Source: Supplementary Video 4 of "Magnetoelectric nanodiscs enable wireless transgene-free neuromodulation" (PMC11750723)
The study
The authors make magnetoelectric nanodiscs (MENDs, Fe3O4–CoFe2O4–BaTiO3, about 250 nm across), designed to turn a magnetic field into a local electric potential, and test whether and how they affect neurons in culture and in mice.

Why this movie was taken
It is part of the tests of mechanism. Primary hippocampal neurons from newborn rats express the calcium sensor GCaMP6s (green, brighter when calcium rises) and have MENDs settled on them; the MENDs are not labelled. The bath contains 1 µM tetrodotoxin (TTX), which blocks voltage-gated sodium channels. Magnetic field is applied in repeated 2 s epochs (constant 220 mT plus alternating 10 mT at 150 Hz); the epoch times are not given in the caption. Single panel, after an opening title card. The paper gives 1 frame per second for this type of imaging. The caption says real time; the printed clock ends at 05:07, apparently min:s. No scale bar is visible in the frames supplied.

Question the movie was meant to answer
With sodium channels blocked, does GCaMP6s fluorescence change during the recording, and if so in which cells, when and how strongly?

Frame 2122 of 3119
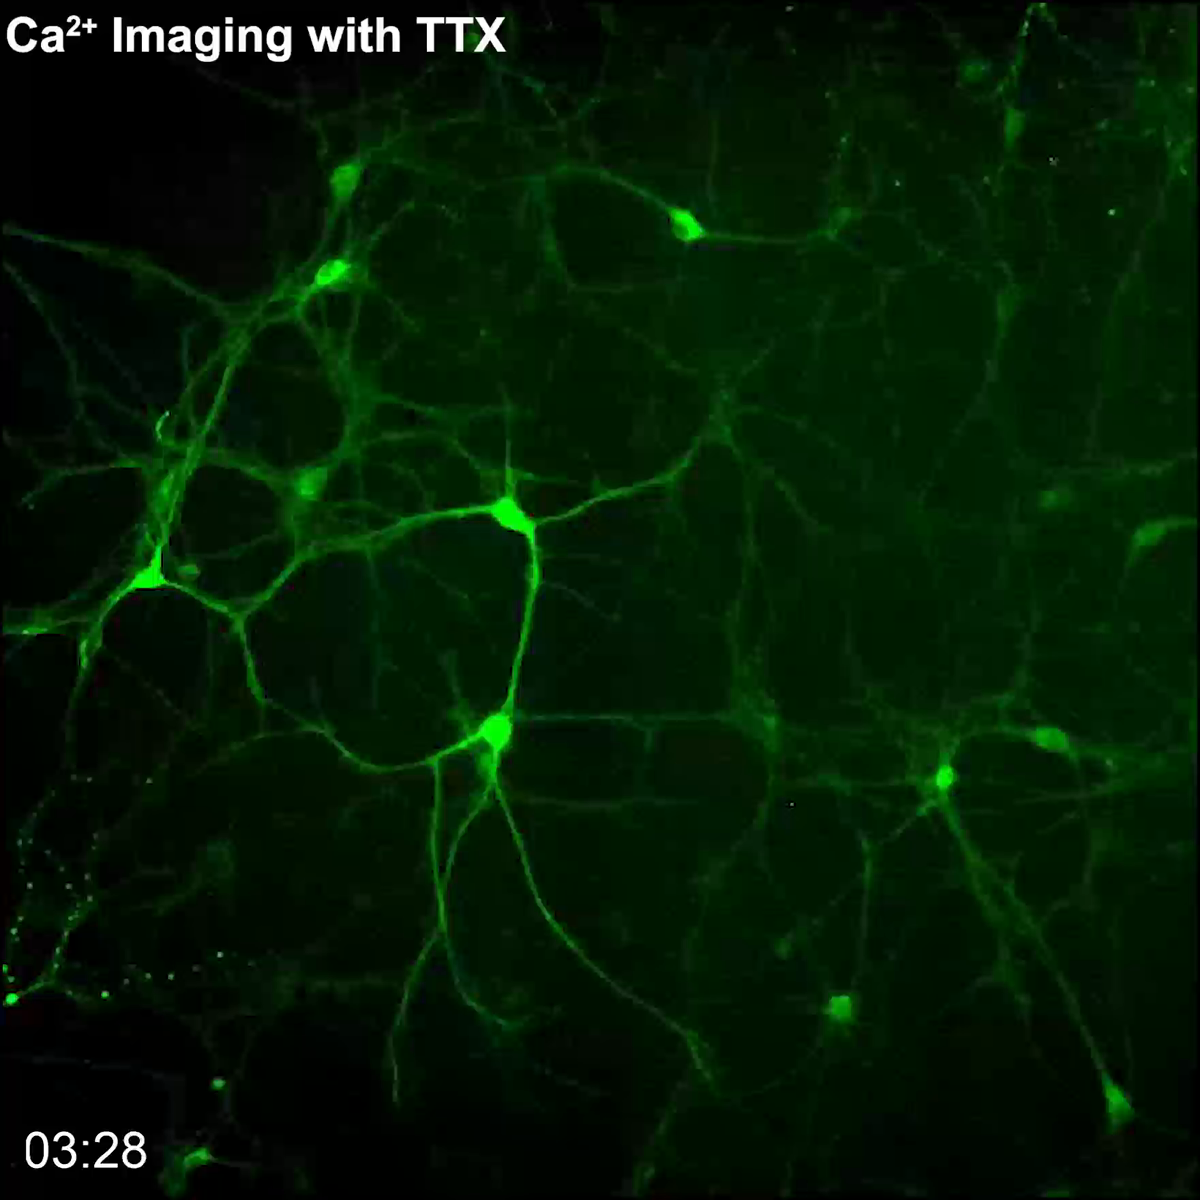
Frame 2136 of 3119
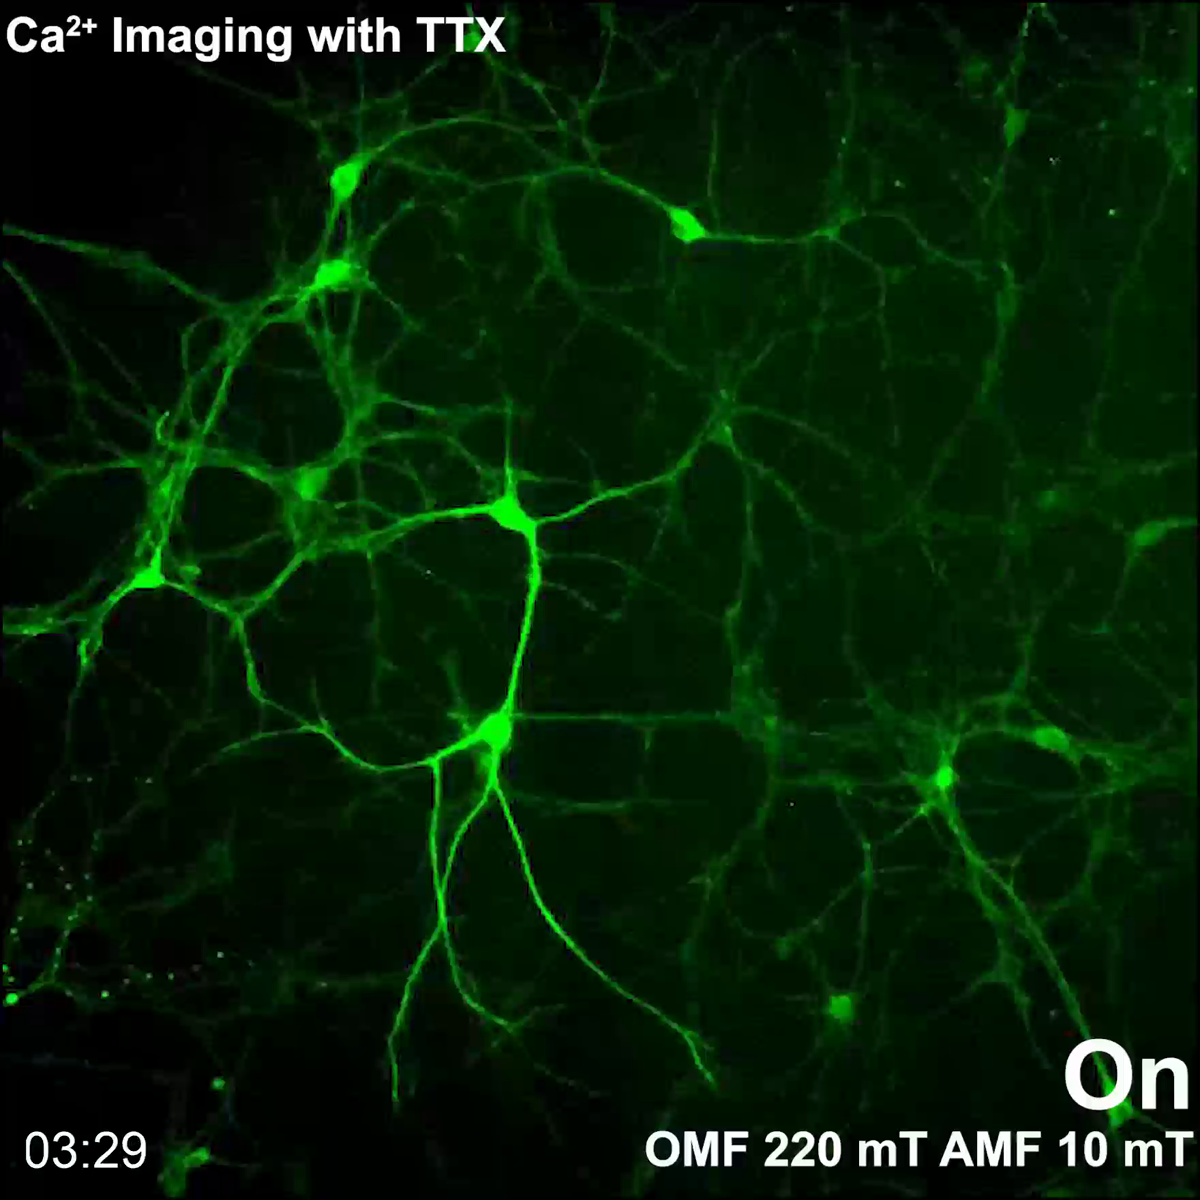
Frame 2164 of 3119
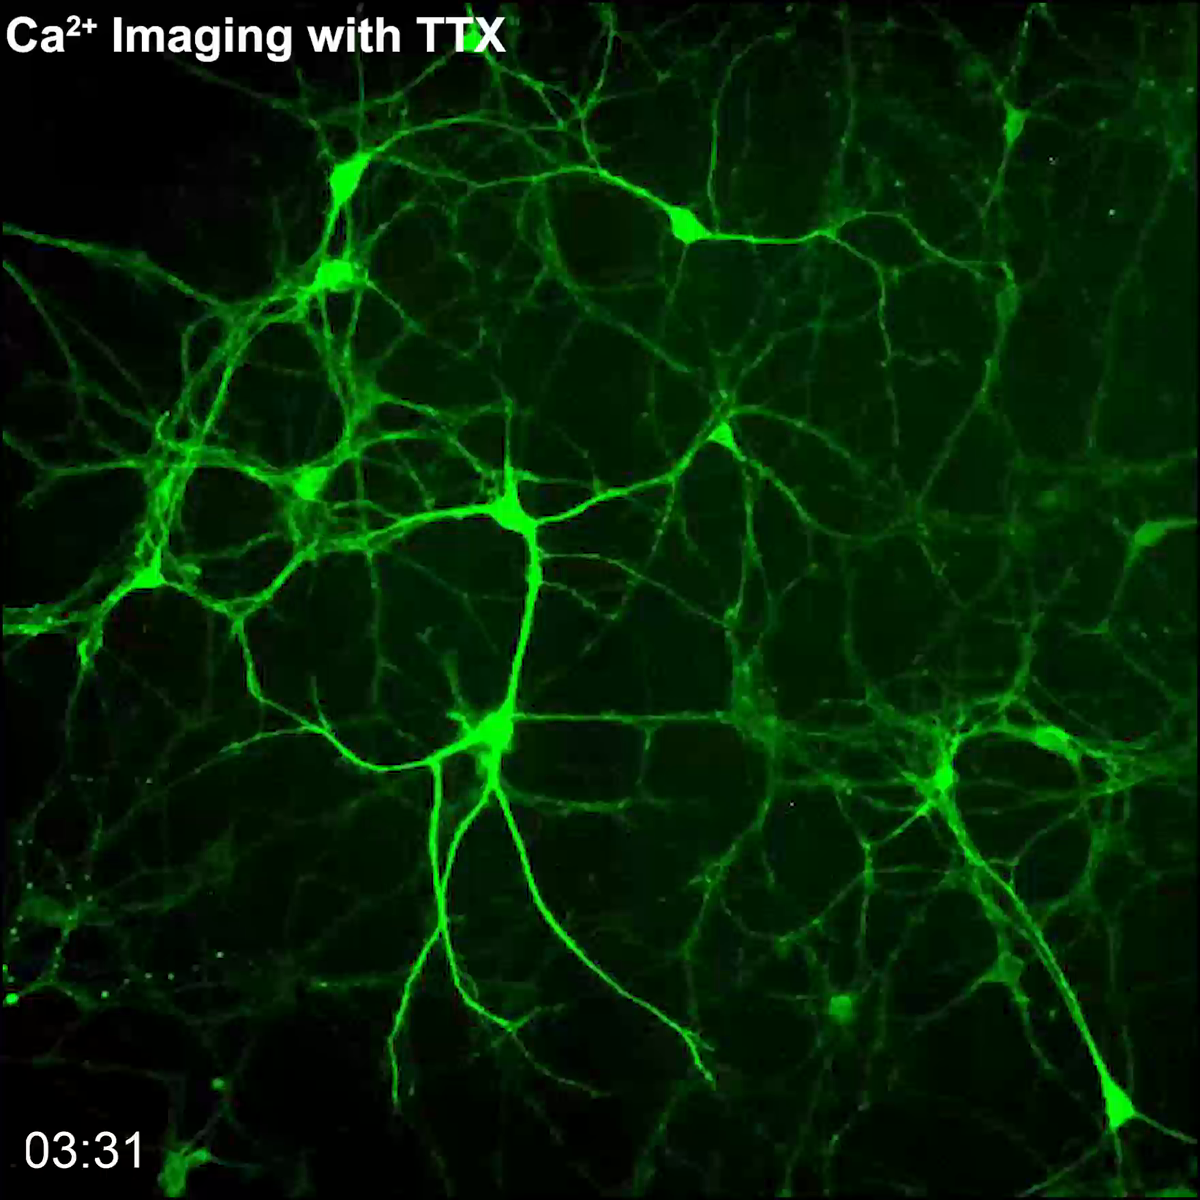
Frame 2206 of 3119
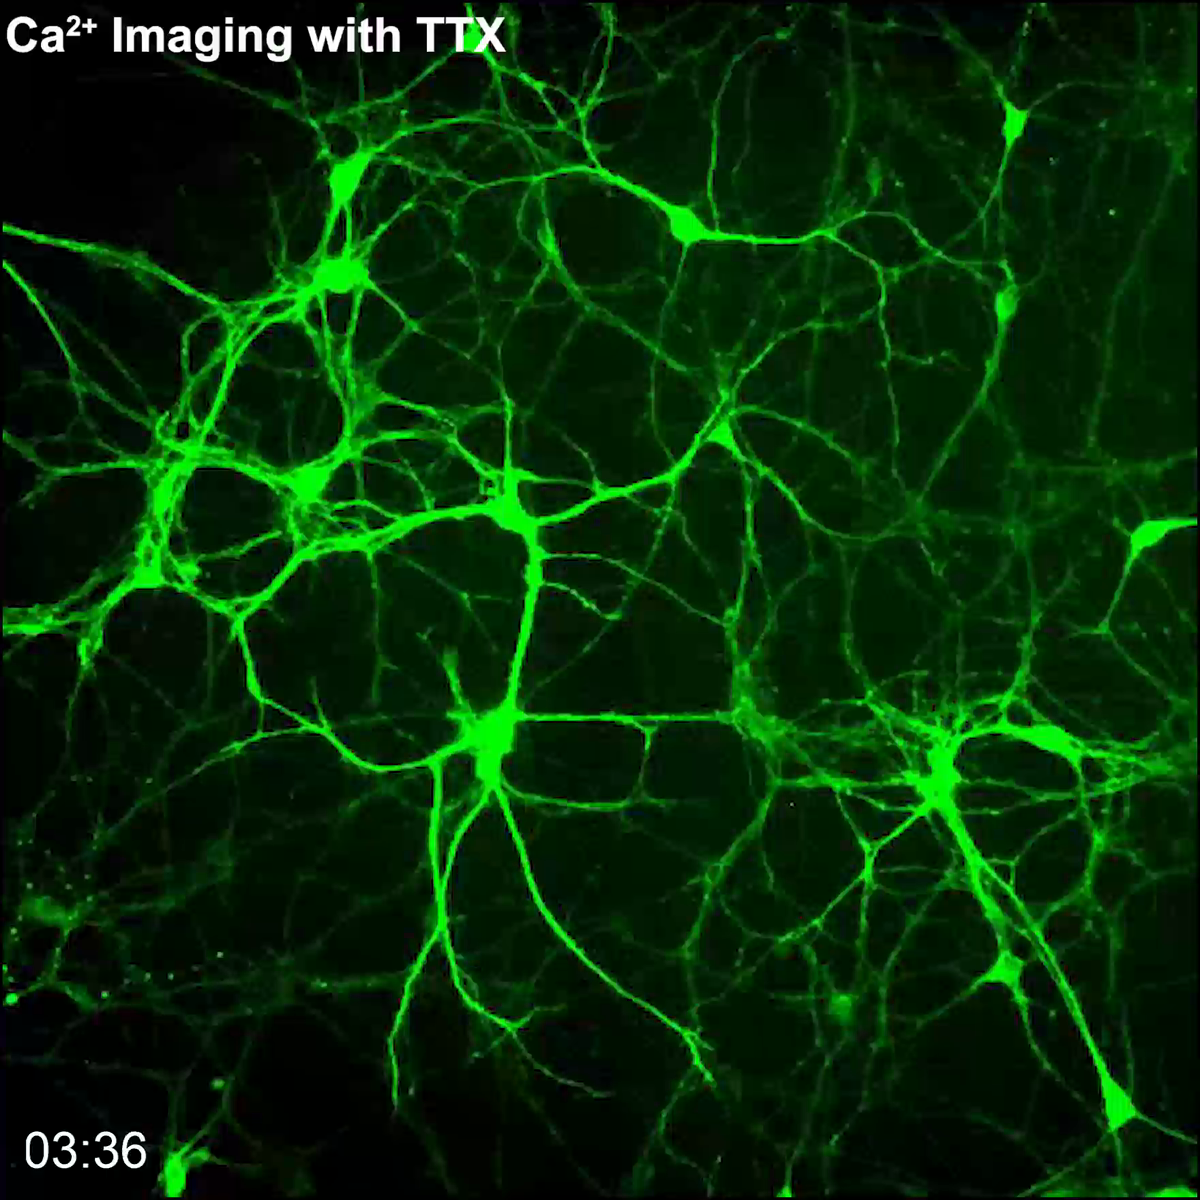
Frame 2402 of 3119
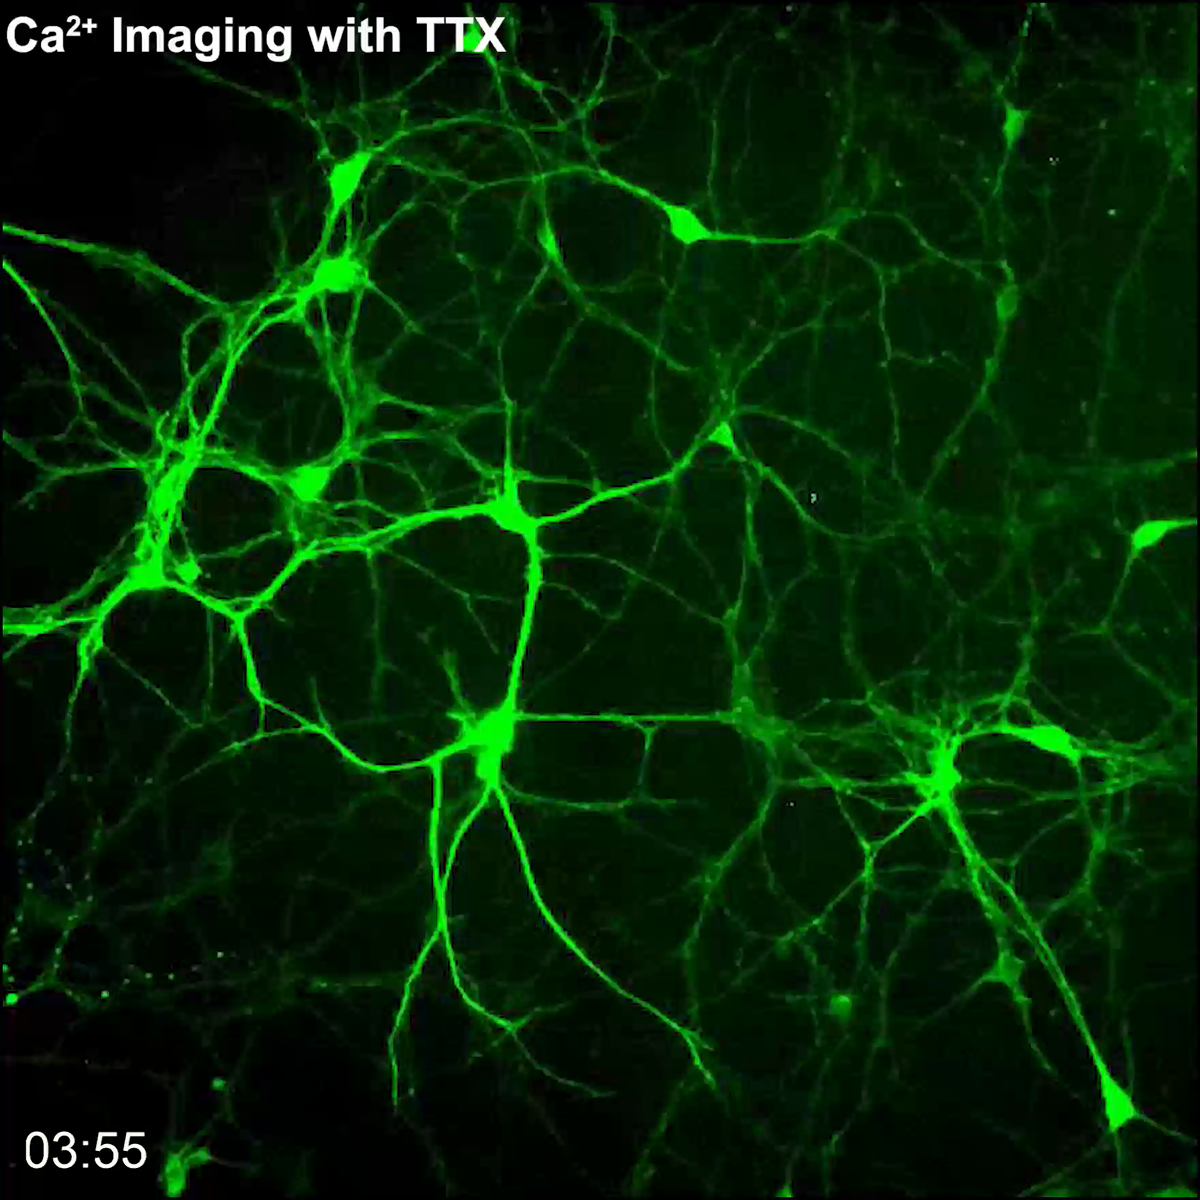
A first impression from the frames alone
One of three marked epochs is followed by a culture-wide calcium plateau of almost a minute in TTX. Seen: after the 03:28 label calcium climbs to about 03:38, stays high in the central pair past 04:13 and is near rest only by about 04:30. All earlier rises, including those after 00:30 and 01:58, cleared in seconds. A 2 s stimulus with pump clearance alone cannot give this. Inference: an all-or-none network state such as a seizure-like event, a spreading-depolarisation-like event, or a plateau held by L-type channels, NMDA receptors or raised extracellular potassium. The field could trigger such a state without driving each cell directly. It happened only once.

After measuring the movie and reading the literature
Long culture-wide calcium surge despite sodium-channel blocker
In one rat neuron culture given a sodium-channel blocker, the third of three brief magnetic pulses coincided with a calcium surge lasting about 50 seconds at 115 of 123 measured spots; the authors already plot it without discussing it, its cause is untested, and many cells were flashing together before any marked pulse, so the block may have been incomplete.

What could not be tested comes first. No sham epoch, no particle-free culture in TTX and no electrical check of the block is available, so cause and mechanism are inference. The event was seen once.

The surge itself is real. Starting within one image of the third field label, calcium rises at 115 of 123 spots chosen from the resting image alone, and at 113 of those it stays above half-peak for at least 15 s. The mean climbs for about ten seconds to nearly three times rest, falls almost straight and is back at baseline about fifty seconds after onset. Earlier transients reach at most a third of that and have half-widths of 1.4-3.4 s. Drift, text overlay and saturation do not explain it. The first reader's 'plateau' is really a ramp up and down, ends nearer 04:20, and is staggered: central cells first, far-left cells several seconds later.

Why so long? Calcium entry probably outlasted the pulse, though slow clearance of a very large load is not excluded, since an exponential with a free offset also fits the fall. The main caution is the drug. At 10 s, before any marked epoch, 89 of 123 spots brighten together. Such synchrony normally needs action potentials, so the block may have been incomplete and the event a superburst-like network discharge (about 42%). Hippocampal cultures can produce such events without a field. Against this, superbursts are reported in dense mature cultures, transients here were shrinking, and sparse neurons in Supplementary Fig. 24 also stay elevated for over a minute without TTX. TTX-resistant calcium-channel activity is the main rival (about 28%); nanodisc responses that partly survive TTX and depend on calcium channels are published. The ripples during the fall do not settle it, because puncta share them.

Did the field cause it? One event beside one of three labels has about a 3% chance by my estimate. The other two of three epochs gave rises that 22% and 13% of label-free windows match. None of four other movies shows an event this long, but none contains TTX.

The source paper already plots it: Fig. 3g shows the hump after the third bar only, and Supplementary Fig. 23a shows many of 300 neurons lit from about 210 to 245 s. The text says only that depolarisation was diminished but not eliminated. What remains is a caveat about the TTX control, not a new phenomenon.

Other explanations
(a) TTX-resistant calcium entry (L/T-type channels, possibly NMDA receptors or raised potassium) with TTX working: about 28%. For: TTX stated; PMC9630493 reports residual multi-epoch magnetic responses in TTX and loss with calcium-channel blockers; prolonged elevation in sparse cultures (Fig. S24). Against: synchronous activity in up to 89 of 123 spots before the first marked epoch.
(b) Graded direct drive by MENDs (the paper's reading): about 10%. Against: the other 2 of 3 epochs gave at most about 15-25% of the third's early rise (0.15, 0.23 v 1.04), and calcium kept rising about 9 s after the 2 s label.
(c) Spontaneous event coinciding with the label, any mechanism: about 10%. For: Video 5 has a large event about 37 s after its second label.
(d) Spreading-depolarisation-like event: about 8%. For: 115 of 123 spots recruited, later left side, quiet after. Against: most of the field half-rises within 3 s, recovery in 50 s, no visible swelling (by eye).
(e) Imaging artefact: about 2%.
The claim that a 2 s stimulus with pump clearance alone cannot give this is likely but not proven: earlier loads cleared in 1-3 s, but a much larger load can clear more slowly. 'All-or-none' is untestable with one event.

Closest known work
Nearest: PMC11750723 (source, opened) plots the same event. What is left as new is only the description: duration, recruitment order, later quiet, and pre-field synchrony.
PMC3770920 (opened): hippocampal cultures; superbursts of 36.5 s (10.5 s in controls) and neuronal calcium superoscillations of about 95 s after hyaluronidase, blocked by diltiazem, not by an NMDA blocker. Same: duration and network extent. Differs: no TTX, no field. Its CNQX sensitivity of superbursts shows they need synapses there.
PMC9630493 (passages read): magnetic nanodiscs; 100 nM TTX almost removed first responses and reduced but did not abolish later ones; nifedipine or mibefradil left few. Differs: magnetomechanical, 30 s epochs, no minute-long event in passages read.
PMC5802926 (passages read): superbursts of tens of seconds in dense mature hippocampal cultures; it says superbursts occur only in dense cultures, which counts against that reading for this younger culture (imaged about 9 days after seeding).
PMC11452489 (passages read): spikeless plateaus of 200-500 ms; far shorter.
PMC13426097 (word search only): no TTX match.

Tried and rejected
Label overlay as cause: false spikes in the lower-right region at all three labels, region excluded, event remains. Drift, saturation: rejected. Exponential clearance to baseline: poor fit, but a free-offset exponential fits. Repeat in Videos 1, 2, 3, 5: not found. Responses to labels 1 and 2: each within spontaneous background. Ripples as proof of continued coupling: tested against puncta and downgraded to inconclusive. Counts for the 14.4 s transient (17 of 123) are not used because the preceding 10 s transient contaminates their baseline. Transient at 201 s: only 17 of 123 spots, so not every early transient is culture-wide. Which plates of Fig. S23a share the event, and where Fig. 3g's initial sharp spike comes from: not resolvable.

